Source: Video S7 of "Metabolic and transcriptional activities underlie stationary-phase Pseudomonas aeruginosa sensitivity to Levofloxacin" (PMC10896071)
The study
The authors treat non-growing, stationary-phase cultures of P. aeruginosa with the fluoroquinolone Levofloxacin, which inhibits DNA topoisomerases, and follow single cells by time-lapse microscopy alongside survival and metabolic assays.

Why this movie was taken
It is the second biological replicate for strain PAO1 ΔrecA, which lacks recA, a key gene of the SOS DNA damage response; wild-type cells are filmed separately. Cells were grown 16 h in minimal medium with succinate, then seeded on a 1.5% agarose pad made from cell-free conditioned (spent) medium with 5 µg/mL Levofloxacin (about 15× the wild-type MIC) and propidium iodide, at 37°C. Single panel: phase contrast (grey) merged with propidium iodide (red), which the authors use to mark non-viable cells. The drug is present throughout; in this study imaging began roughly 30 min after seeding. One image every 10 min for 24 h; printed clock 00:00 to 24:00 (h:min). Scale bar 10 µm.

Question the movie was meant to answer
Without recA, what happens to cell shape, cell integrity and propidium iodide staining during Levofloxacin treatment, and when?

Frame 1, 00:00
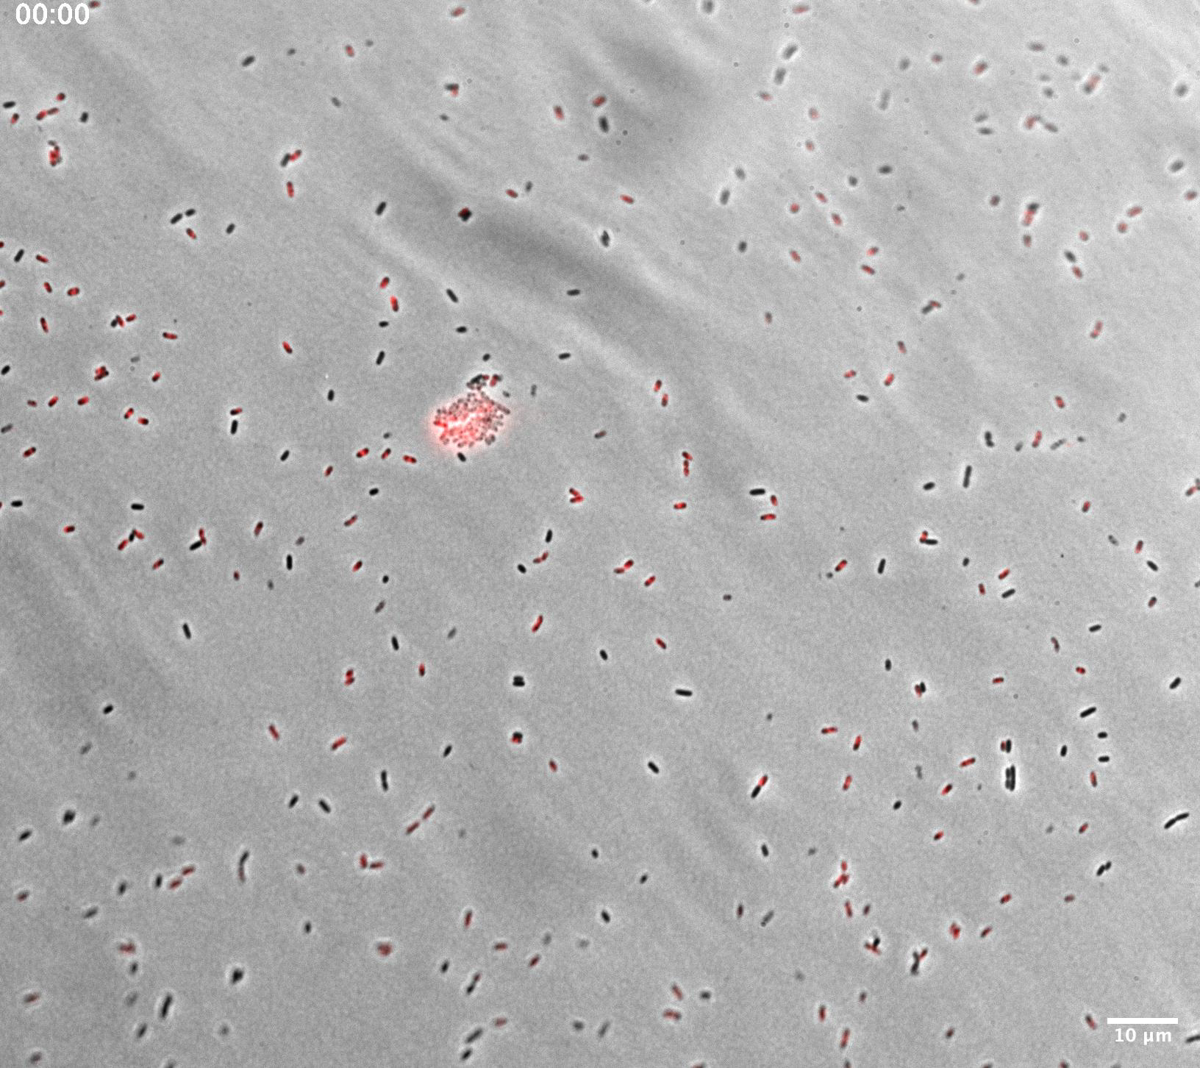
These are stationary-phase *P. aeruginosa* cells, short rods about 1.5-3 µm long that have stopped growing, held on spent medium that should give them little to grow on. Levofloxacin traps gyrase and topoisomerase IV on cut DNA, and these complexes can become double-strand breaks. RecA normally coats the single-stranded DNA at a processed break, drives homologous repair, and triggers LexA self-cleavage, which switches on the SOS response, including division inhibitors. ΔrecA cells lack both repair and signal, so the movie asks whether they can still elongate, and when their envelopes fail. Propidium iodide enters through a compromised envelope and binds nucleic acids, so it reports lost barrier function rather than DNA damage itself.

The population is already mixed: roughly half of the cells carry propidium iodide, while many neighbours are unstained, dark, compact rods. The stain often fills only part of a cell, probably where the nucleoid lies. Stained cells mostly keep their rod shape, so permeability has not yet meant collapse. One dense clump of pale, stained cells or remnants may be material carried over from the culture. Drug exposure began about 30 minutes earlier, so this frame cannot separate early killing from deaths before treatment, which *recA* mutants of other bacteria show even without drug.

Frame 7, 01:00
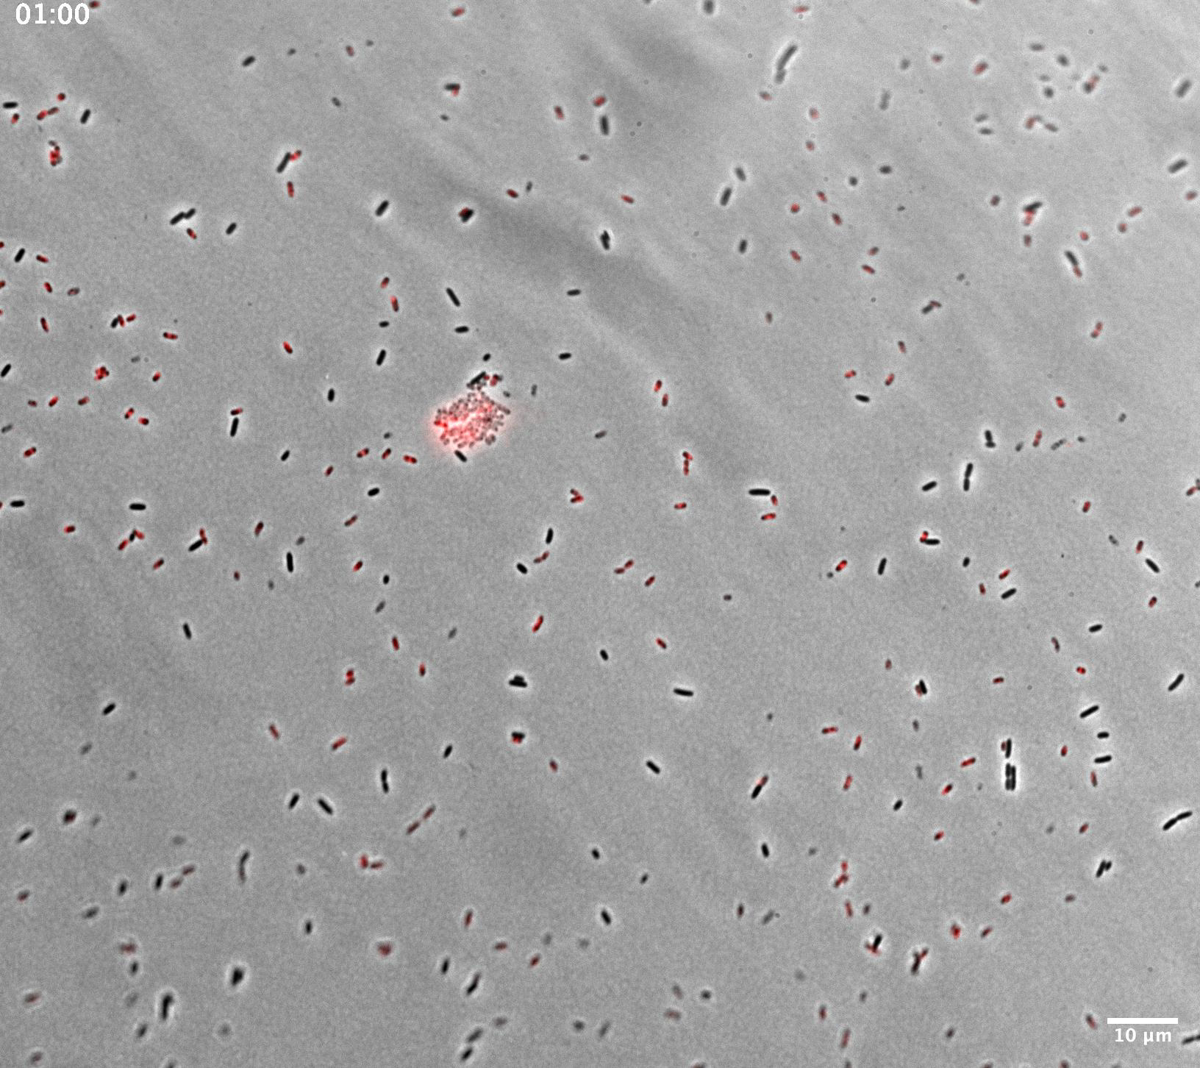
Many of the unstained cells are already elongating, so these *recA*-less bacteria still build envelope under Levofloxacin even though they cannot induce SOS. Several intact rods lengthen visibly within the hour, some by roughly a quarter or more, while their stained neighbours stay the same size. The change is gradual, as expected from wall synthesis and mass gain rather than abrupt swelling. The spent medium therefore supports more growth than I suggested, perhaps on leftover nutrients with renewed oxygen. Without RecA, SulA-type division block is not needed to explain lengthening; one hour is also too short to say that division is blocked.

A few compact rods take up propidium iodide without obvious elongation or bursting, so barrier failure can come before any shape change. In several cells stained from the start, the signal fades, probably through nucleic acid loss or degradation, although bleaching could contribute; this is not recovery of viability.

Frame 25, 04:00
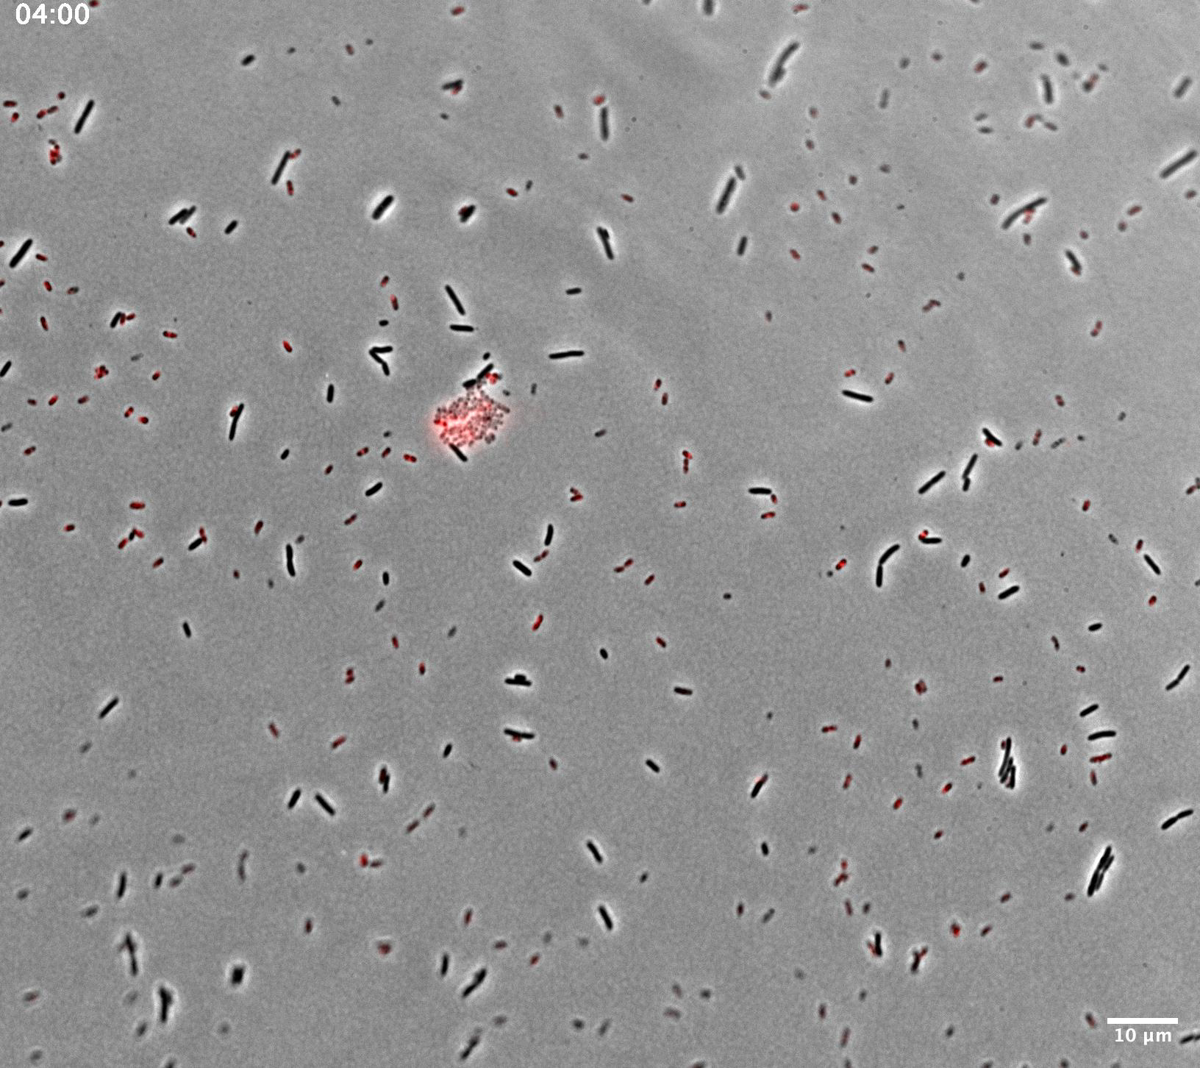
The cells that kept their barrier have gone on growing, and some divide, despite lacking RecA and having no SOS response. Roughly a third of the unstained rods have nearly doubled, many to 4-6 µm, while about half have hardly changed. Their timing is uneven: some gained most of their length by 02:30, while one above the clump lengthened mainly after that.

Division is clearest at lower right. Both members of an offset pair lengthen until they part near mid-length around 03:30, leaving four rods. A rod above the clump becomes a sharp V between 02:00 and 02:30, as expected when daughters snap apart. This fits the absence of SulA-type inhibition: cells could divide using chromosomes copied before the drug, but that is a guess.

More cells lose their barrier, mostly compact rods but not only those. One of three stacked rods at right had doubled to about 4 µm. Its cytoplasm drew back from one pole at 03:20-03:30, leaving a pale wall tip, and by 03:40 propidium iodide filled the whole cell and its outline wrinkled. So failure can be sudden in a single cell, and probably begins with loss of water and turgor before the membrane admits dye. Nothing bursts.

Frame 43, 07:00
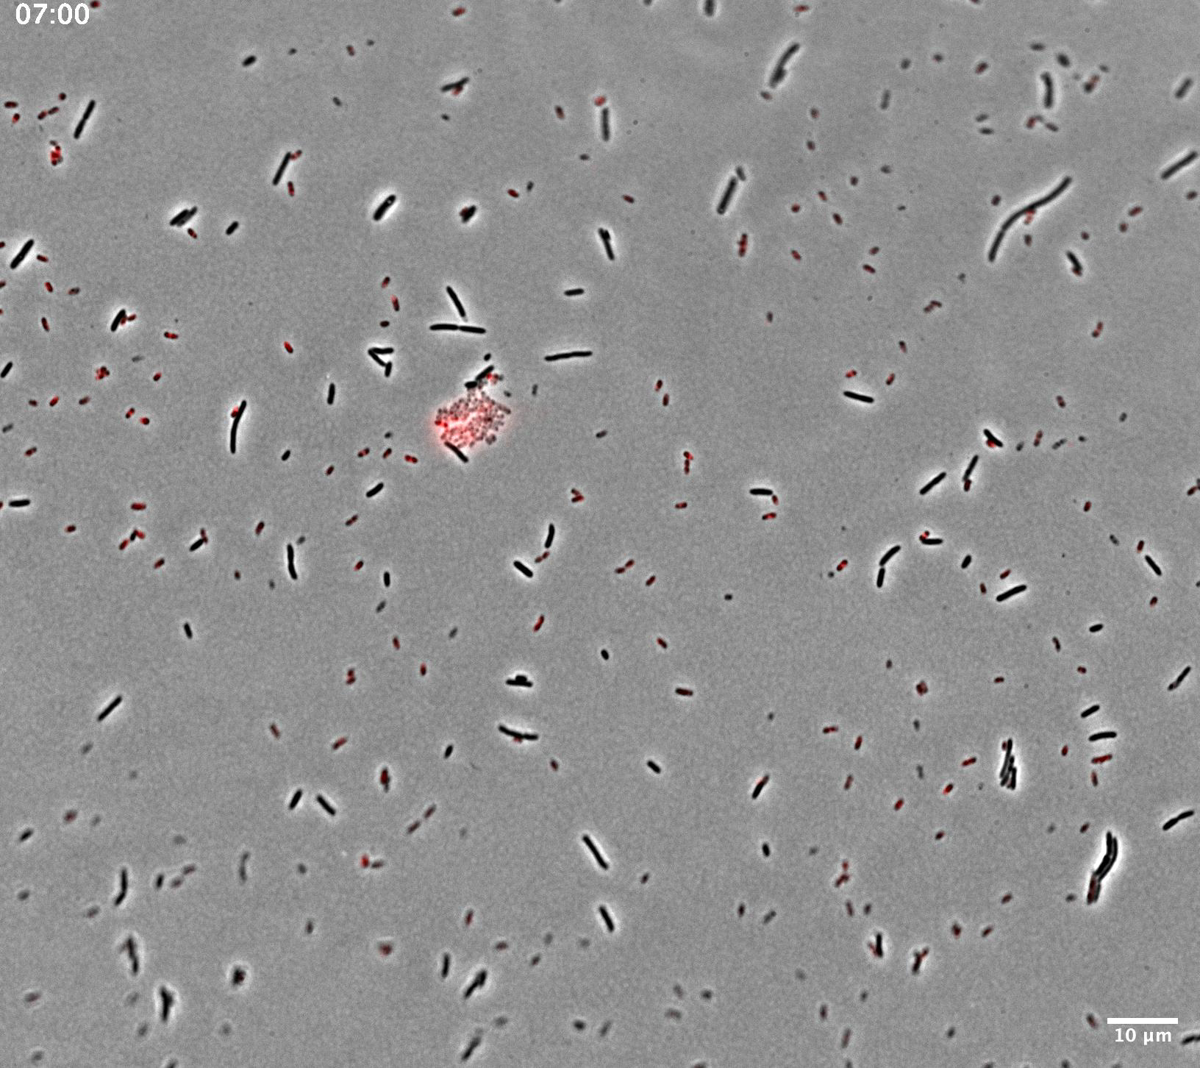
Growth has now narrowed to a minority: most unstained rods have nearly stopped, while a few keep making envelope under Levofloxacin. The clearest case went from about 8 to 16-17 µm, although a notch about 5 µm from its lower end, visible since about 06:00, hints at a septum. Just above the clump, a rod went from about 3.5 to 8 µm and now has a clear mid-cell constriction. Cells can therefore become very long without RecA-dependent SOS induction. One guess is that unsegregated or damaged DNA delays the septum through nucleoid occlusion. Why so few continue is unclear; fewer trapped topoisomerases or better reserves are possible.

Elsewhere, a kinked pair now has a clear gap, and one arm of the V looks subdivided, further signs of division.

Barrier loss continues at a low rate. An unstained rod at upper right that had more than doubled, to nearly 4 µm, took up propidium iodide at 06:30 and bulged at its side. In the lower-right group of four, the rods at one end stained or paled between 06:30 and 07:00 while those beyond the gap stayed dense, so the daughters have separate cytoplasms. In a 6 µm rod above the clump, the cytoplasm has drawn back from one pole, leaving pale wall behind, without any dye entry. Growth thus does not protect against envelope failure.

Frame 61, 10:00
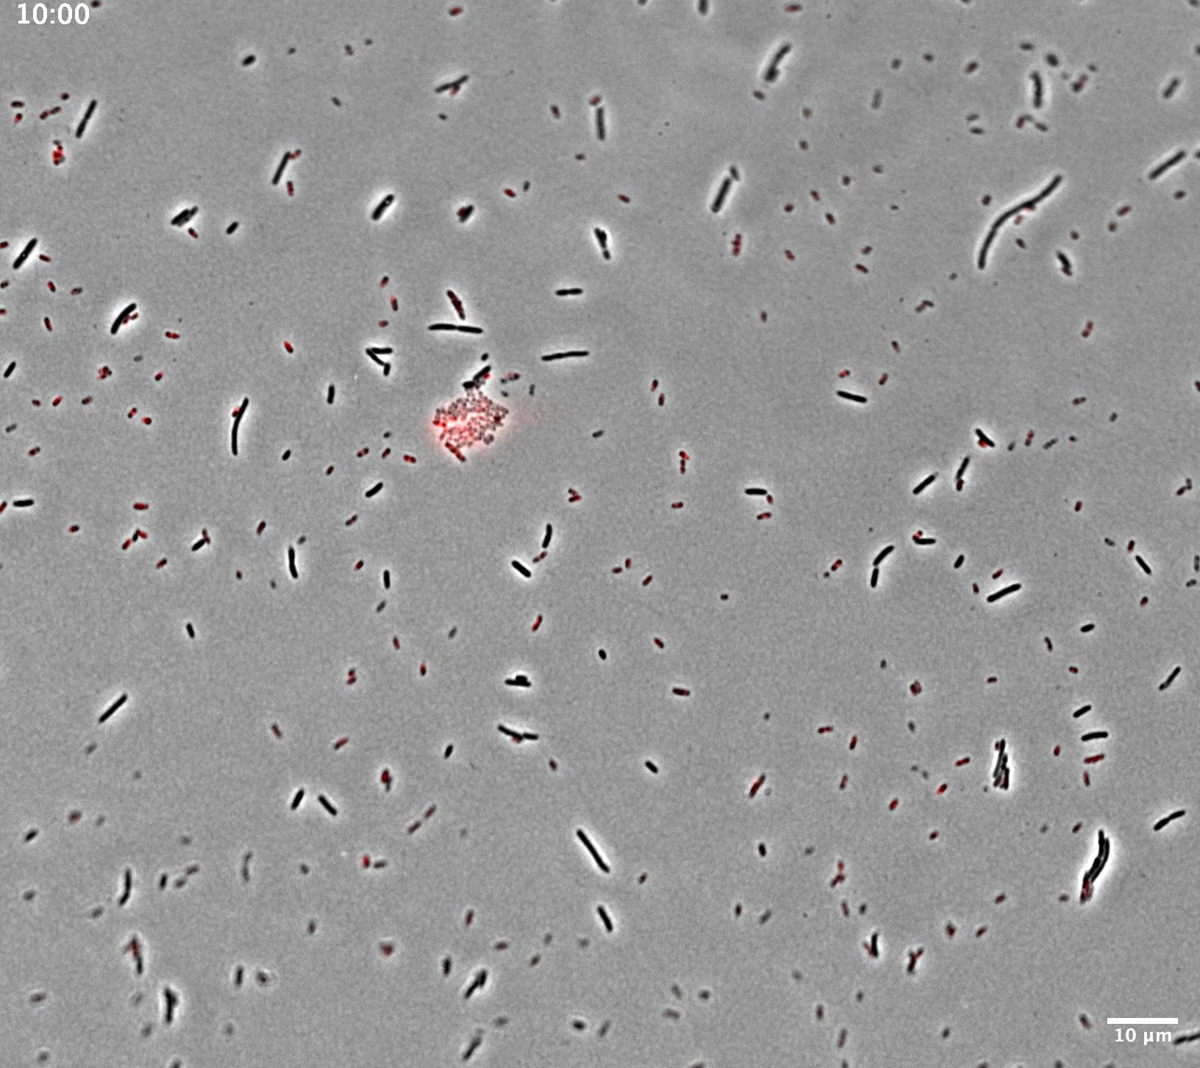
Growth has nearly stopped in most of the population, and cells that had elongated are now losing their barrier. The longest filament, upper right, gained only about 1 µm in three hours, to nearly 18 µm, and stays unstained; the constricted rod above the clump stays near 8 µm without separating. A few cells still build envelope: one rod at lower centre went from about 6 to 7 µm, and one at left from about 3.5 to 5 µm. The plateau could reflect exhausted nutrients or DNA damage that limits transcription; the movie cannot separate these.

The rod above the clump whose cytoplasm had withdrawn shows how one cell fails. Its dense body stayed about 4.7 µm long inside a 6 µm wall until 08:50, still without dye. At 09:00 propidium iodide filled it along about 5.6 µm, and ten minutes later it was crumpled, shorter and bulging near its middle. Probably it first lost water, leaving cytoplasm shrunken inside a stiff wall; then the inner membrane gave way and the contents spread back. Barrier loss is thus abrupt after a long prelude.

The rod at the clump's lower edge stains by 10:00. I see no bursting, so death remains asynchronous; many elongated cells still exclude the dye, though that does not prove they can recover.

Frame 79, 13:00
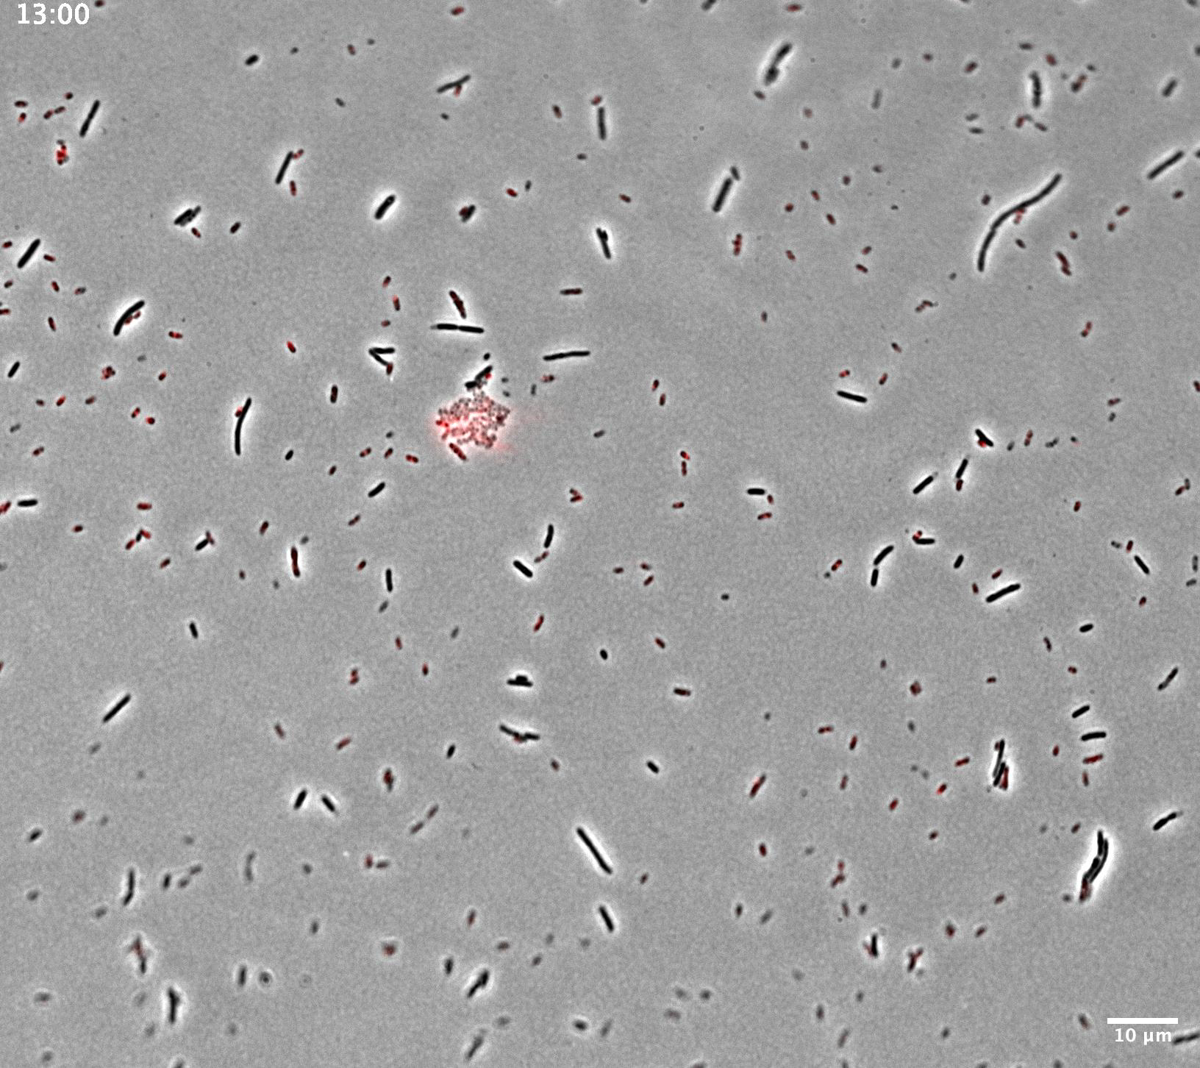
Growth is ending, and what now changes is mainly membrane integrity, one cell at a time. One rod at left still lengthened, from about 5 to 6 µm, and then nearly stopped by 11:30; the lower-centre rod gained about half a micrometre at most, and the longest filament holds near 18 µm. The filament's notch persists about 6 µm from its lower end. This could be a late septum or just bending, since the two parts have not separated.

Several unstained cells now show cytoplasm drawn back from one pole: the constricted rod above the clump, one of a pair near the right edge, and a lower-left rod whose dense body shrinks from about 3.8 to 3.0 µm. Dye still stays out, so they probably lose water and turgor before their membranes fail.

The roughly 5 µm rod left of centre loses its barrier between about 11:00 and 12:00. The short, bent cell beneath the long filament and one member of the elongated lower-right bundle follow by about 12:30, and a compact rod at lower centre by 13:00. Nothing bursts, so the wall outlasts the membrane barrier. Since cells fail after growth has stopped, active elongation is not needed at the moment of death. Accumulated unrepaired DNA damage or energy loss are both plausible, but the movie cannot distinguish them.

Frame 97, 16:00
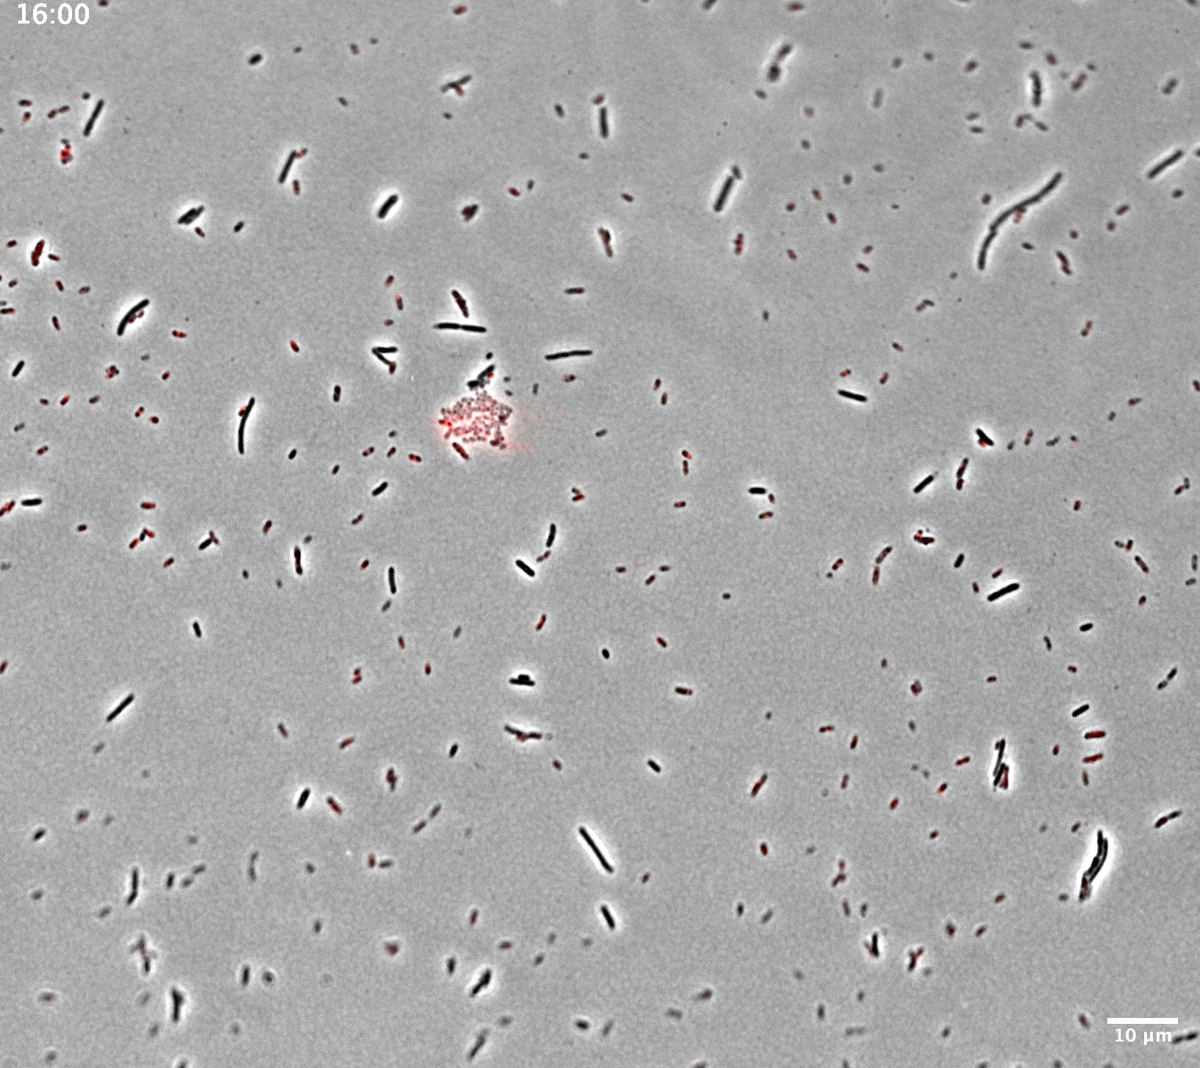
The cells are barely growing, yet barrier loss continues and now strikes several rods that had elongated or kept excluding propidium iodide for more than 13 hours. Cells with withdrawn cytoplasm are among them: the lower-left rod's dense body returns from about 3.0 to its full 3.8 µm by 13:20, and dye floods it at 13:40. One of the right-edge pair refills and stains the same way by 13:50. This order, shrinkage, refilling, then dye, suggests that the inner membrane gives way inside an intact wall. The similar neighbour of the lower-left rod still excludes dye, so a shared local environment does not set the time of failure. Unequal DNA damage or energy reserves could.

A second of the stacked rods at right stains around 13:20, and the roughly 5 µm rod near the upper left edge between 13:30 and 14:00, looking slightly shorter and narrower afterwards. A rod above and right of the clump stains around 15:30, and both members of an end-to-end pair right of centre by 16:00.

The long filament stays unstained and about 18 µm long. At its notch the two parts are now offset sideways, which makes a septum between a long upper and a roughly 6 µm lower cell more plausible. I see no bursting.

